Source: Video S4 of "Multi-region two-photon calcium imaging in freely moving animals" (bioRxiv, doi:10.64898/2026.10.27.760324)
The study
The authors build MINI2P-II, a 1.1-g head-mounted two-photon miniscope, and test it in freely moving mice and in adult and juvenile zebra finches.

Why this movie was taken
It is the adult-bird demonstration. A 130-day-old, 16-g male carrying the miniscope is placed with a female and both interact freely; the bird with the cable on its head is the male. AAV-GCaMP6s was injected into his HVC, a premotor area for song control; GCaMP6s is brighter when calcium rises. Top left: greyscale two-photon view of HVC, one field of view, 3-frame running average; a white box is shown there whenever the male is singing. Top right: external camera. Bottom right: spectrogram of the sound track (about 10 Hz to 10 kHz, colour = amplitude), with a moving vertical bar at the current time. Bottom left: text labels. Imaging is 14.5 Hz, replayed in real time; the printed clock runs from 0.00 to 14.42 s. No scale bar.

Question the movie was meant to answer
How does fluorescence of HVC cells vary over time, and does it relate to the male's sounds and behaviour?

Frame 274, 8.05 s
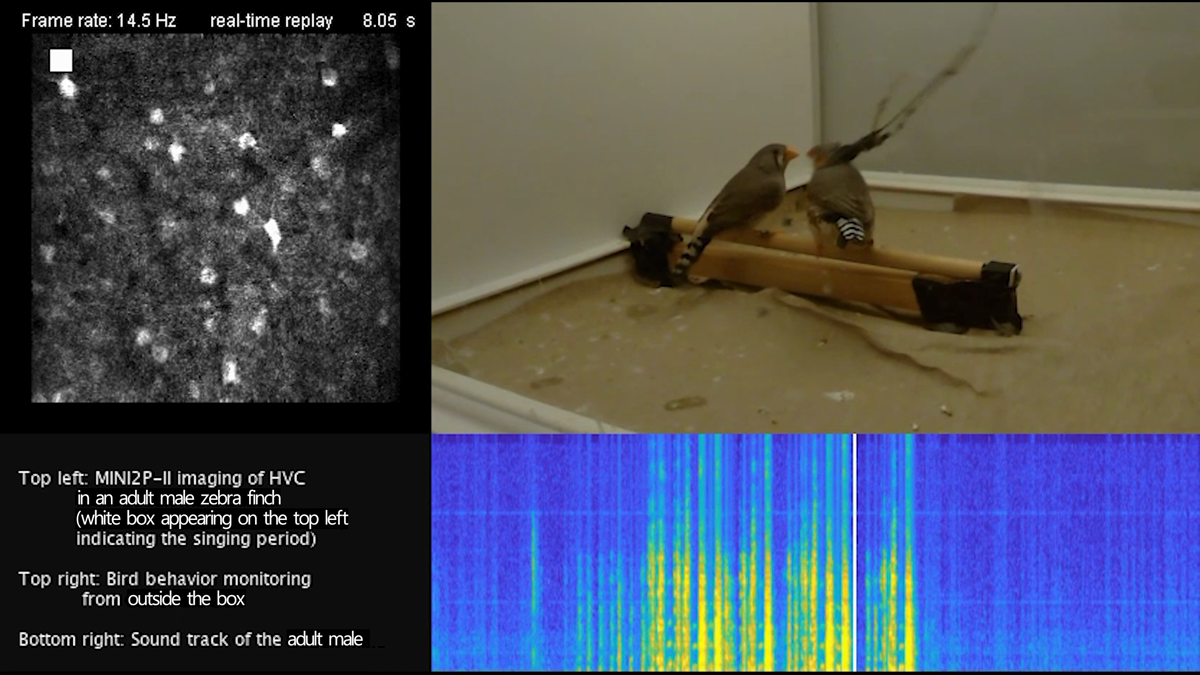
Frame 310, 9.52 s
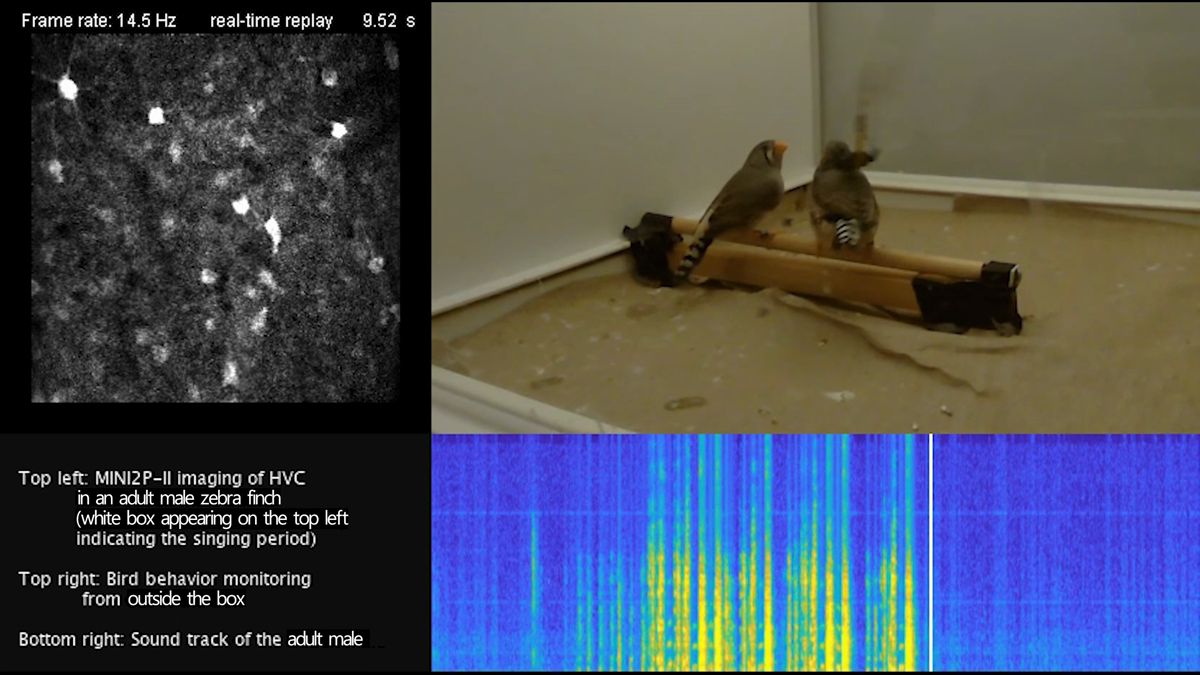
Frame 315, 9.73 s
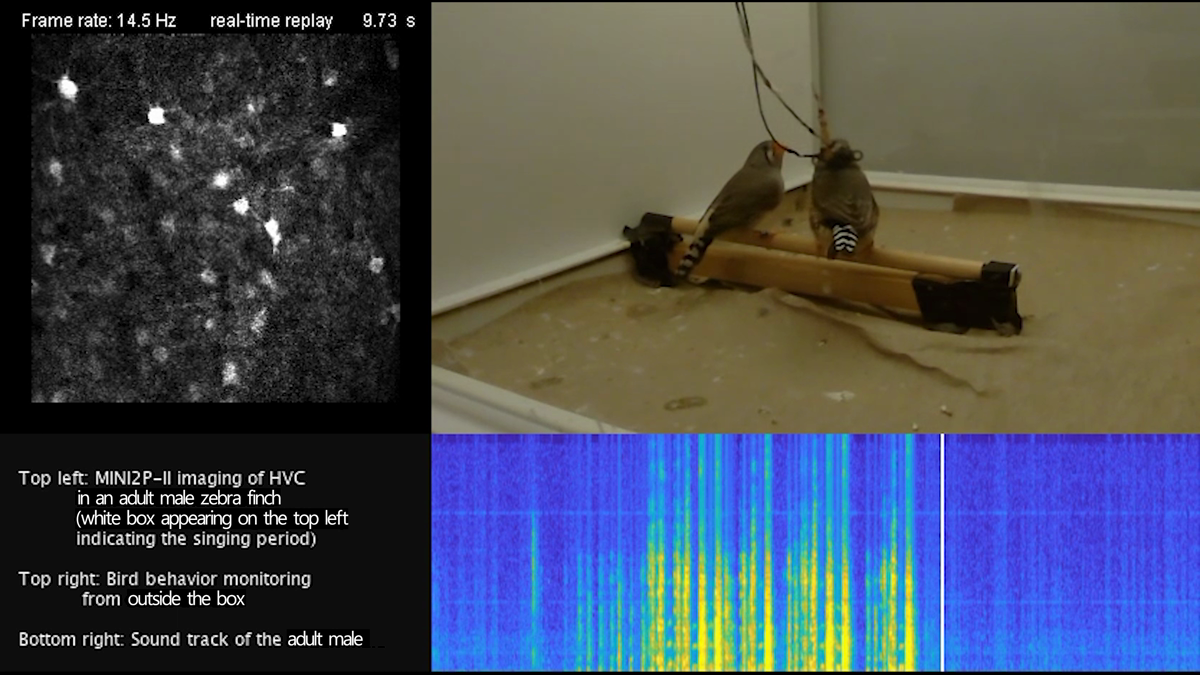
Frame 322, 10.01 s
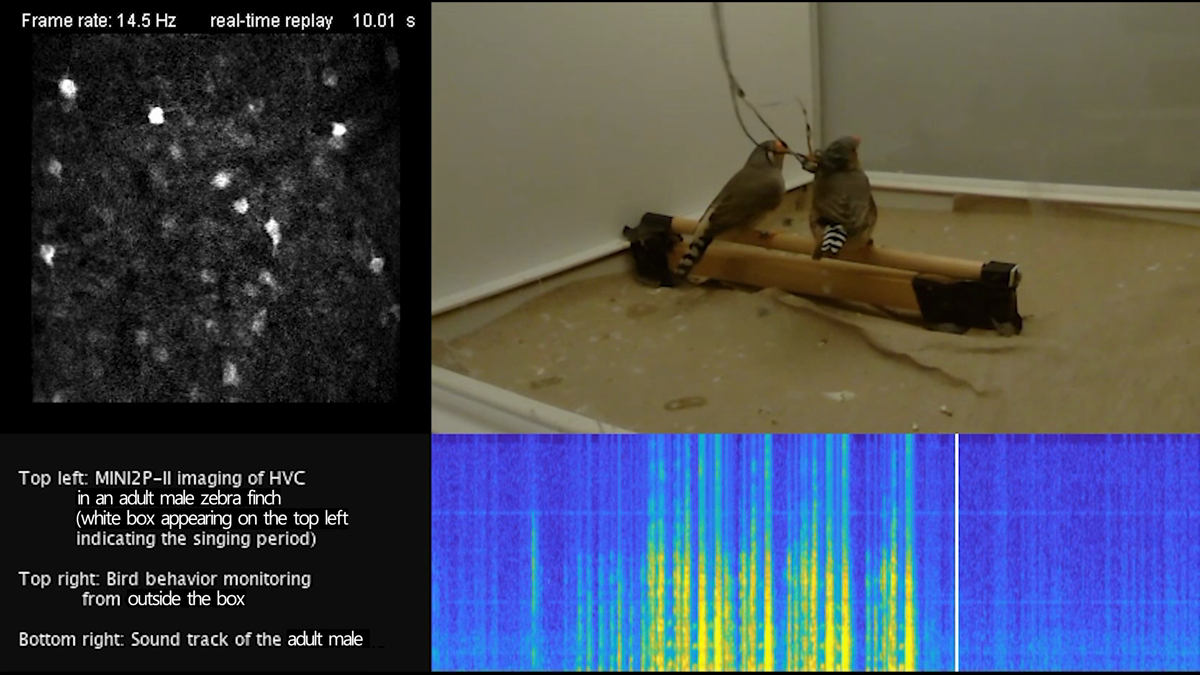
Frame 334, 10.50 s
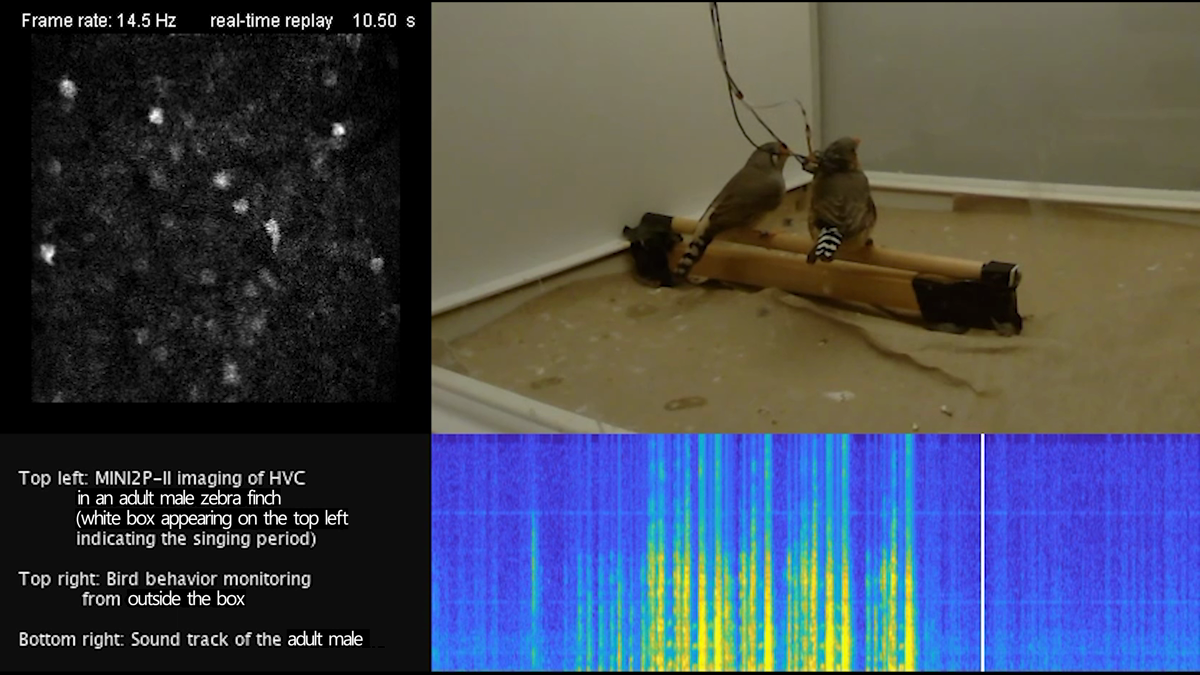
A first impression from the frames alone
A neuron with a large calcium rise only after the song bout ends. Frames: no comparable signal is seen here through the approach, introductory notes or dense song. The soma is absent at 9.10 s, emerges at about 9.45 s, is among the brightest cells at 9.73-10.01 s, then decays over about 1 s. The diffuse background is falling and neighbours hold position. Established: GCaMP6s decay cannot create a new rise, and other work reports HVC neurons active around song but not in it. Inference: a bout-termination or post-song state signal, well isolated because it starts after the sound stops. A head turn overlaps the first part, and the song-level background could have hidden small earlier events.

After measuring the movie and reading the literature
Songbird brain cell lights up after song ends
In a courting zebra finch, 1 of 79 measured cells in a song-control brain area showed no clear activity through seven seconds of singing and then lit up strongly about 0.3 seconds after the last sound, which fits an already published class of cells but was seen in a single song bout.

Two limits come first. Whether this cell responds at every song end cannot be tested here, because the movie holds one bout and the figure's second bout cannot be matched to it. And 8 of 62 bright cells fired only once in the clip, 6 of them within song, so a single event just after song is not by itself evidence of song-end tuning.

A male zebra finch sings to a female for about seven seconds while HVC is imaged. Most bright cells and the diffuse background are raised during song, and the background starts to fall as the last syllable ends at 9.05 s. One round soma does the opposite. Its local signal is 15.9±2.6 before song and 18.1±6.3 during it, climbs from 9.33-9.37 s, reaches a clipped plateau near 180 by 9.65 s, and halves by about 11 s. With a strict limit on song-time signal it is the only such cell of 79; with looser limits there are 2 or 5.

The fluorescence event is real. The field moves by no more than 0.2 px, an injected shift is recovered, and the pattern of other cells is stable. Its shape matches itself at 0.96 during the event and 0.21 just before. Raw brightness rises while the background falls. A song-time copy at 15% of its size would have been seen.

What it signals is open. The male turns his head in the same frames, but 8 of 8 earlier head-motion peaks gave no comparable rise, including one silent turn with a similar cable swing. That silent turn is a single, imperfect match. The sound track shows no sign of running ahead of the imaging, so a displaced last-syllable response is unlikely.

The source paper summarises HVC as song-locked, yet its Fig. 6F-ii plots one or two traces that stay flat through song and rise 0.2-0.9 s after offset. One may be this cell; that match is inference.

The kind of cell is already in print. Daliparthi et al. (PMC6592689) found HVC-RA neurons in courting zebra finches active only around song, some only after it. What is confirmed here is one event in one unlabelled cell after one bout, consistent with that class. A termination signal, its cause and its repeatability are untested. Aligning the source paper's traces to offset in both bouts, with head direction, is the next step.

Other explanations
1) A sparse cell whose single event happened to fall just after offset, or a late, unreliable member of song-related activity. For: 8 of 62 cells are single-event, 6 of them in song. Against: spontaneous events are rare in the adult outside song (Fig. 6E). About 20%. 2) Turning the head away. For: the turn begins at frames 307-310, within a frame of the rise, and the head-region motion there is only moderate (50th-87th percentile), so motion size alone is a blunt control. Against: a silent turn that swings the cable from right to left at frames 98-115 gave +6.8, and all 8 earlier head-motion peaks gave -2 to +17 against +160. That is one comparable silent turn, made on the floor and not after song; later turns at 11.0-13.3 s show no rise but fall on the decay. About 8%. 3) A late last-syllable response or a display lag. Against: within song the field's rate of rise correlates best with audio (0.79) when imaging leads sound by about 0.2 s, so there is no sign of imaging lagging the sound track; syllable repetition makes this test ambiguous. Cell (55,167) shows last-syllable timing, already rising at 9.05 s. Uncertainty from the 3-frame average remains. About 7%. 4) Movement or focus artefact: position and pattern of other cells unchanged, event lasts seconds. About 2%. 5) Unmasking by falling background: excluded, since raw soma brightness itself goes from 74 to 240. The rest, about 3%, is something else.

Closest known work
PMC6592689 (Daliparthi et al. 2019, eLife), opened in checks (passages): one-photon calcium imaging of HVC-RA neurons in zebra finches singing to females. 54.3% of neurons were active within 5 s before or after song or in silent gaps; of those, 17.8% only after song offset and 40.6% only before; 18.4% of neurons ('peri-song') were exclusively active outside song. It discusses preparation and recovery from singing, and found no HVC-RA neurons responding solely to non-song head movement. Same: species, nucleus, directed song, post-song event in a cell silent in song. Differs: projection-defined cells, many bouts, one-photon; here two-photon, one unlabelled cell, one bout. What is left as new: only one two-photon example, with a measured onset about 0.3 s after offset. PMC3927426 (Hamaguchi 2014), abstract only: auditory input to HVC gated off during singing, a lead and not a match. PMC4454690 (2015), abstract only: local patterning of HVC activity.

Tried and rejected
Image shift: 0.2 px or less, with injected-shift control. Focus change: field pattern stable. Hidden song event: excluded above about 15% of this event. Saturation: clips the peak only. Repeated frames: removed. Head movement as trigger: whole-panel motion measure was insensitive to this turn (1.35 at 9.53 s, near ordinary), so it was replaced by a head-region measure; 8 of 8 earlier peaks and one silent turn gave no comparable rise. Imaging lag behind audio: not supported. Labelled neuron 7 in Fig. 6C: position does not match. Post-offset as a uniquely active moment: rejected. Timing beyond chance among single-event cells: tested, not shown. Repeat in S5: no song bout marked.

